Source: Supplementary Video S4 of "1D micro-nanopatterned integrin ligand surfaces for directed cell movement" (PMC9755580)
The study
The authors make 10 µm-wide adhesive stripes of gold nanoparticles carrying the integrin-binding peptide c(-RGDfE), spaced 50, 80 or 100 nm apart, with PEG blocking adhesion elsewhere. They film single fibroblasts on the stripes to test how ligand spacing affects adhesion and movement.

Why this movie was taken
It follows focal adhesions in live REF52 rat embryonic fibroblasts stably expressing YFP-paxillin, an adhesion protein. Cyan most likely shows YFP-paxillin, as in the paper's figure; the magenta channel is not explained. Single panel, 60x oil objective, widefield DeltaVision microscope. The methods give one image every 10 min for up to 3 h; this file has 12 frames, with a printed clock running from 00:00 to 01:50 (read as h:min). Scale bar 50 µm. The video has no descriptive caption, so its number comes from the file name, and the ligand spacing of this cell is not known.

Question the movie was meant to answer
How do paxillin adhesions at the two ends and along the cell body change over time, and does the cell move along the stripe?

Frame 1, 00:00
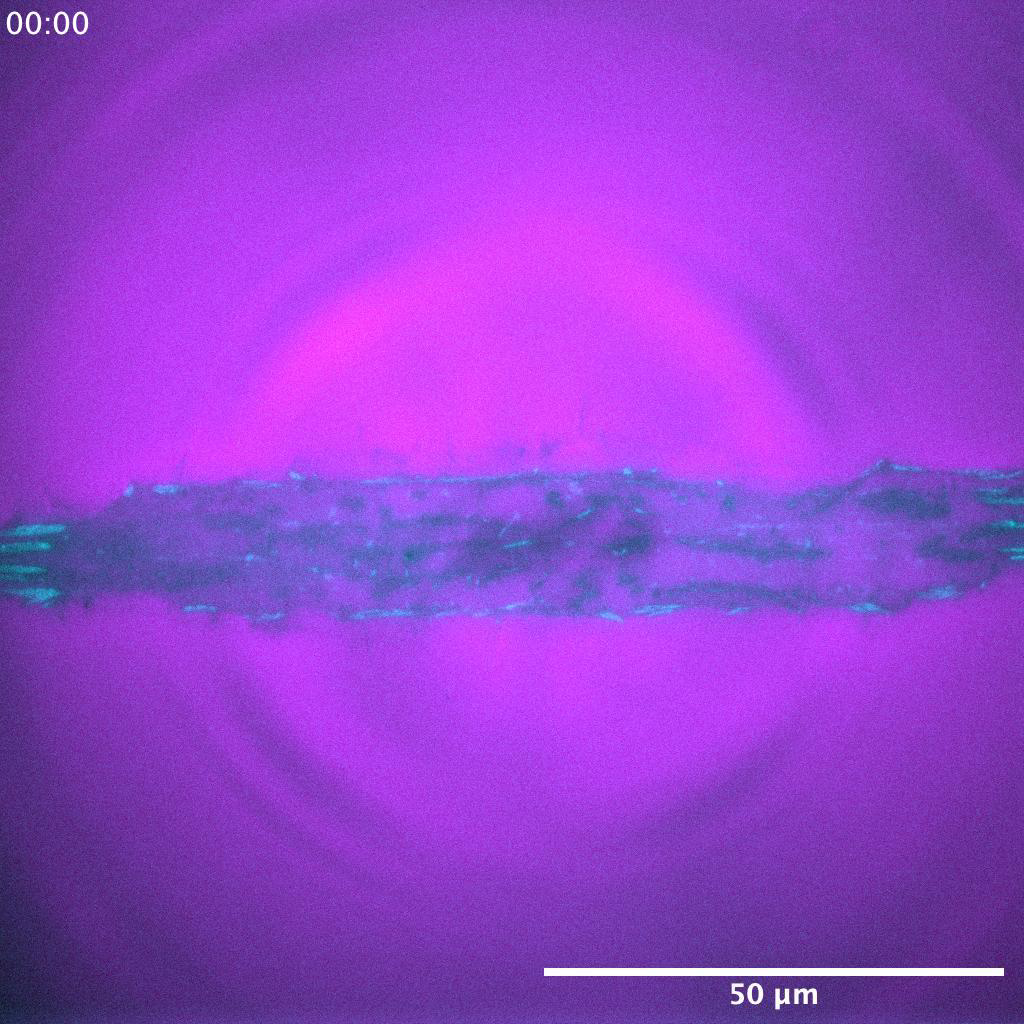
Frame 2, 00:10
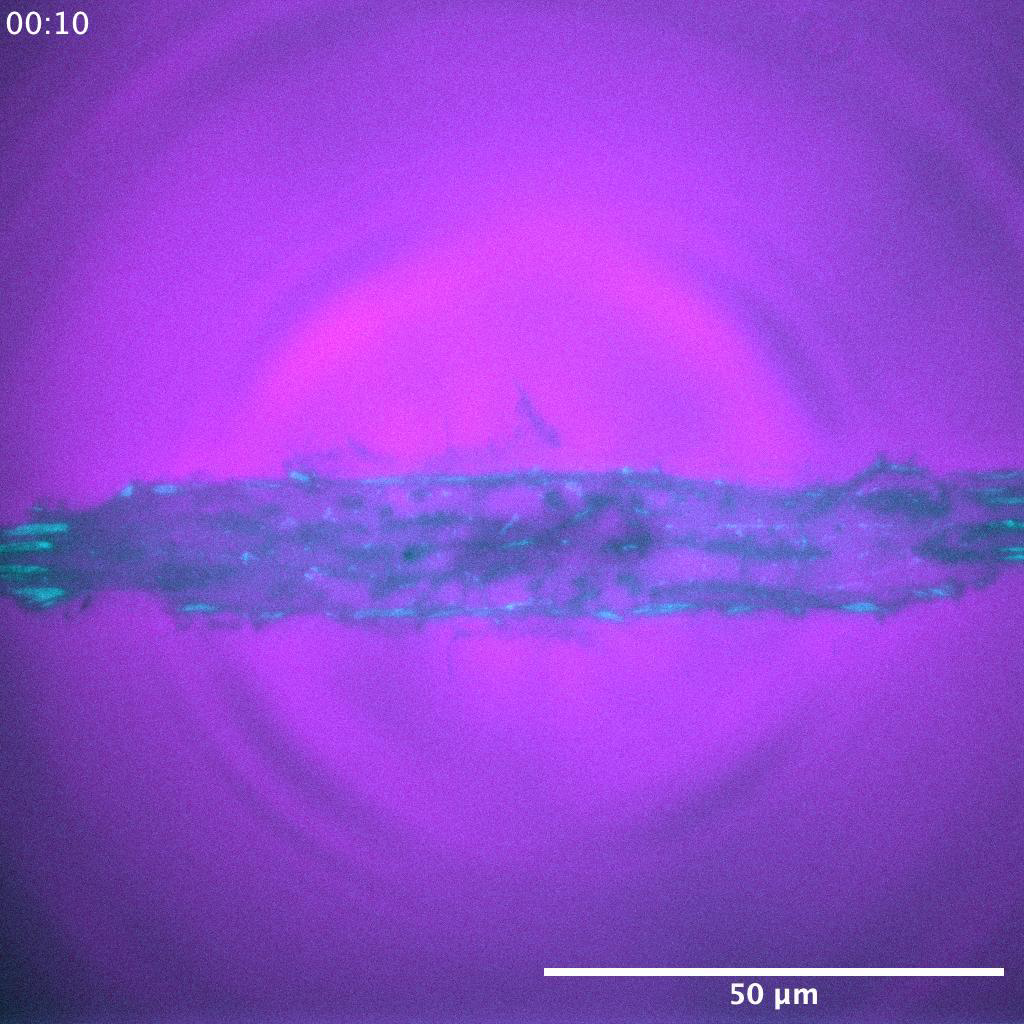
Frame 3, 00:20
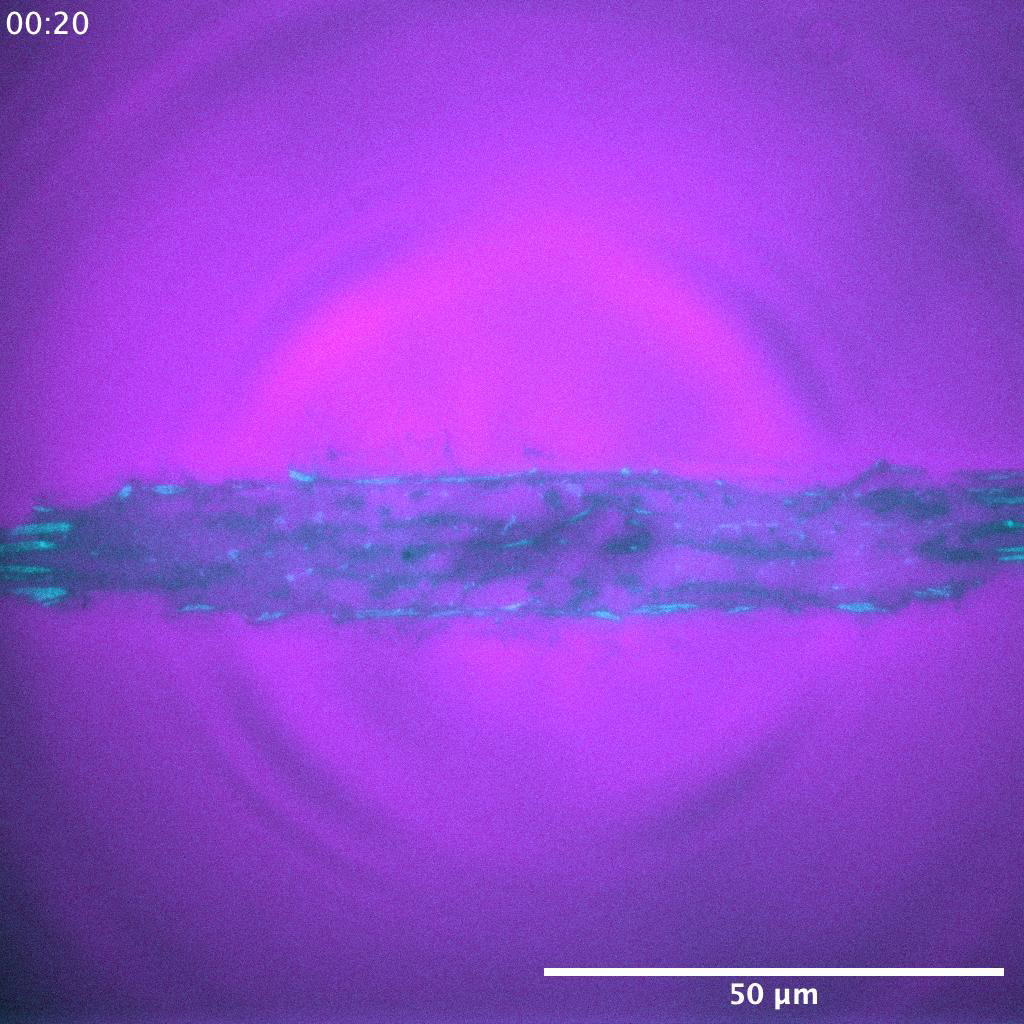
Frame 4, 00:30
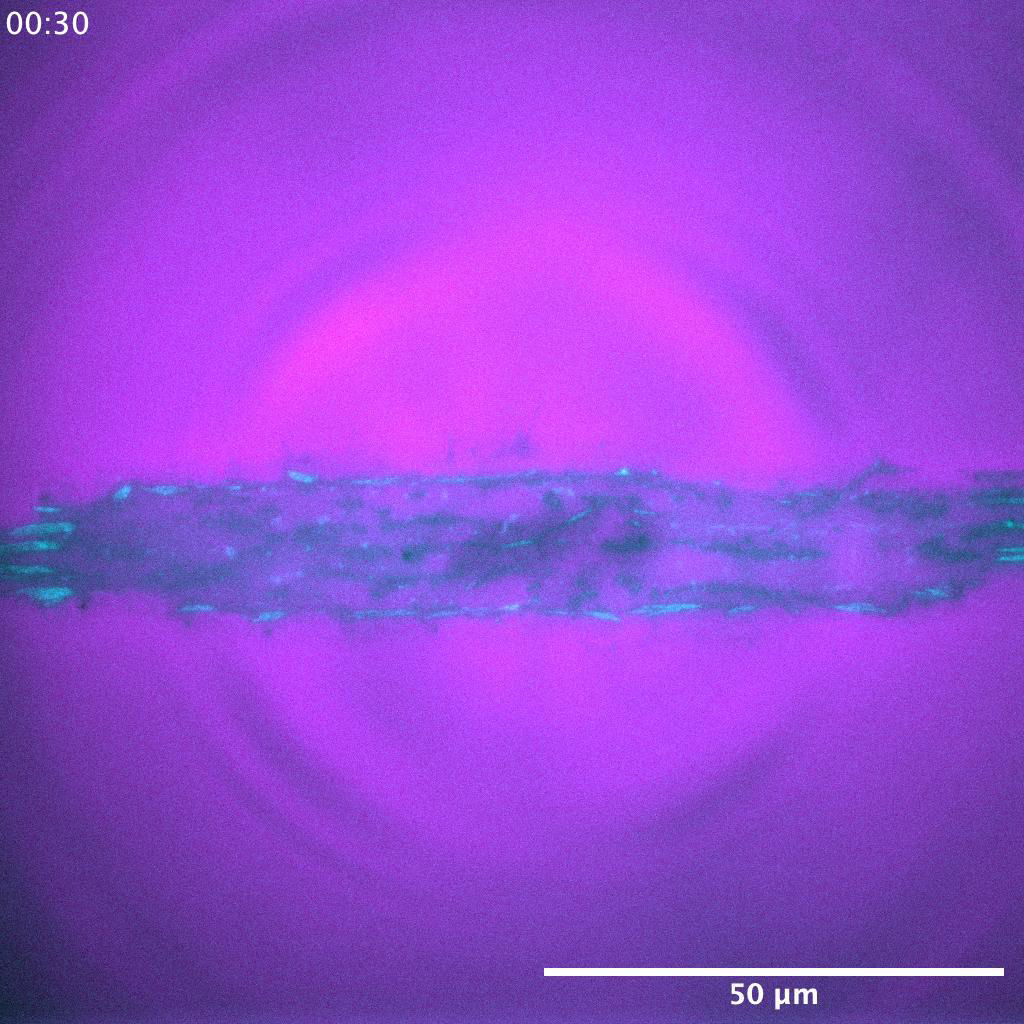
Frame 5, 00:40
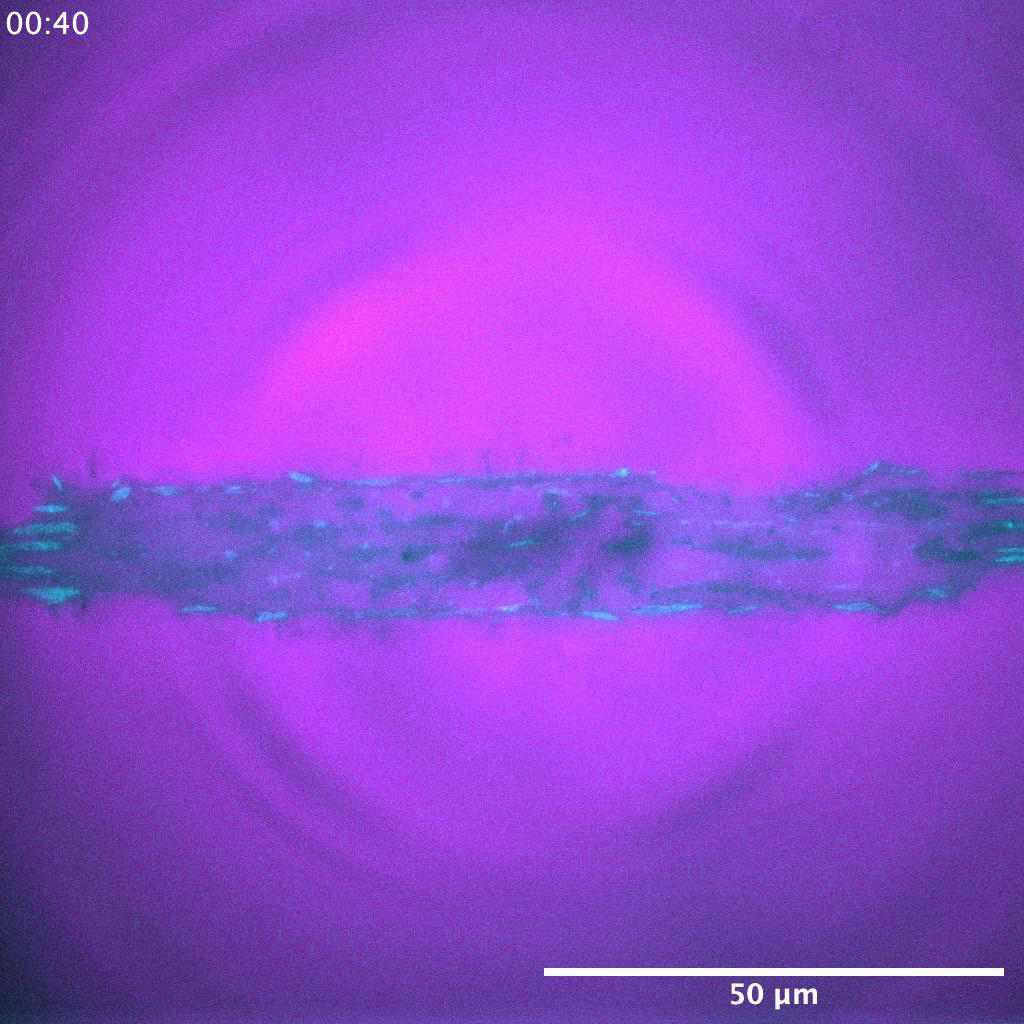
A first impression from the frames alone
Plaques at both ends shift inward toward the body while the cell body stays still. Seen: inner tips of plaques at both ends move toward the body by a few micrometres, mostly by 01:20. The lowest left plaque moves at both its inner and outer ends, while a nearby marginal adhesion and the landmarks beneath the body stay put. Opposite shifts at the two ends rule out simple image translation. Established: focal adhesions slide or treadmill inward at retracting edges, while adhesions of advancing ends are usually nearly fixed to the substrate. Inference: both ends may be behaving like rears at once, with tension balanced so that the body does not move. Ligands are held on nanoparticles, so integrins would have to re-engage along fixed spots, or the cluster would have to treadmill. A slow slip of the clutch at both ends is a possible state between firm anchorage and migration.

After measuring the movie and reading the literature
Grip points slide mainly at one cell end
In the one cell filmed, which did not move along its stripe for two hours, the grip points at the left end shifted inward by a few micrometres and faded, while three of the four measured at the right end kept their outer ground and only grew inward, a mix of behaviours already known for such adhesions.

What could not be tested comes first: there is one cell, its tips and the outer ends of its right plaques lie outside the field, images are 10 minutes apart, and no actin, myosin or force was recorded. The one testable other cell, the 100 nm cell of Video5, did not repeat the sliding: four left-end adhesions moved 0 to 5 pixels, none inward beyond noise, in 60 minutes.

The first reader saw inner tips move toward the body at both ends of a still cell and proposed that both ends slip like rears. The inner tips do move, in 8 of 8 plaques measured. The symmetry is not supported.

The reference is adequate: most contact patterns under the body shift by 1-5 pixels, and two left margin adhesions stay within 3 pixels in all but one frame. Noisier patches near the ends and inward drift of 8-14 pixels in right margin adhesions count against a perfectly fixed surround.

At the left, the lowest plaque moves 4.7 µm at its inner tip and 2.6 µm at its outer tip; both ends move cleanly in 2 of 4 plaques, and the other two agree but are limited by the field edge or fading. Old plaques lose two thirds of their signal while new ones arise at the upper left, peak at frame 6 and then decline. A contact test changed my reading: the ground vacated by the two middle plaques stays dark in magenta and that of the lowest partly so, while that of the top one lightens. The plaques mostly move beneath an edge that remains, so a retracting rear is not shown.

At the right, 3 of 4 plaques keep their outer ground bright for 110 minutes and lengthen inward by 1.2 to 4.6 µm. The fourth lets go of its outer end in frames 11-12, and contact there lightens, which favours the first reader's view for that plaque.

I therefore favour, at 0.75, an asymmetric description: sliding or treadmilling with loss at the left, mainly inward growth at the right. That contractility drives either is inference.

The paper describes strong adhesions and competition at both ends until one lets go, but its live-paxillin figure shows other cells, Figure 3 shows end positions schematically and Figure 6 fixed cells. Sliding with disassembly is published (PMC11217342), as are elongation along actin bundles (PMC3726642) and retrograde sliding of β3 adhesions (PMC8007706). What remains new is at most the asymmetry in one cell, so the score is low.

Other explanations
1) Both ends slide as balanced rears (first reader). For: inner tips move inward in 8 of 8 plaques; y500 loses its outer end in frames 11-12 and its contact lightens (-85->-50). Against: 3 of 4 right plaques keep outer ground for 110 min; left contact under L2-L3 persists. About 0.15.
2) Drift, magnification or focus artefact. Against: body patches move together by a few px while L4 moves 35 px; background noise is constant. About 0.03.
3) No left sliding, only outer fading plus inner growth (treadmilling). It cannot be separated from bodily sliding at 10 min without marks inside a plaque; L4 lengthens, so some growth is included. A sub-case of the best explanation, about 0.5 within it.

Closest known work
Nearest opened: PMC11217342, focal adhesions slide centripetally, lose vinculin and disassemble, driven by myosin-II. Same slide-and-fade; it differs in being optogenetically triggered and complete in about 10 min rather than 110.
PMC3726642 (opened): paxillin adhesions elongate along actin bundles, about 0.15 µm/min in U2OS; similar to the right end, which is slower (up to 2.7 µm/h).
PMC8007706 (opened): retrograde sliding of β3-integrin adhesions, accelerated by mutation.
PMC11062138 (opened): review of spread, non-moving cell states on 1D lanes.
From memory, not opened: Smilenov 1999 (inward adhesion motility in stationary fibroblasts), Ballestrem 2001 (not in the open collection under the id tried), Rid 2005. Leads only.
Left as new: at most the asymmetry between ends of one still cell on RGD-gold stripes.

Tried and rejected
Background rings as substrate reference: optical, rejected. Half-maximum edges alone: clipped by the field edge, so fixed windows were added. Block correlation of the right end jumped from frame 7 and was not used. The magenta block at the left end did not follow the plaques (0 to 3 px, one frame 10), which spoke against a retracting edge and led to the contact test. L2's fit in frames 11-12 locked elsewhere. Many Video5 tracks jumped by 10-25 px and were not counted. My first draft called the left end trailing-type; the contact test does not support that, so it was removed. Outward movement of a faint body spot and of the upper-left margin adhesion was not pursued.

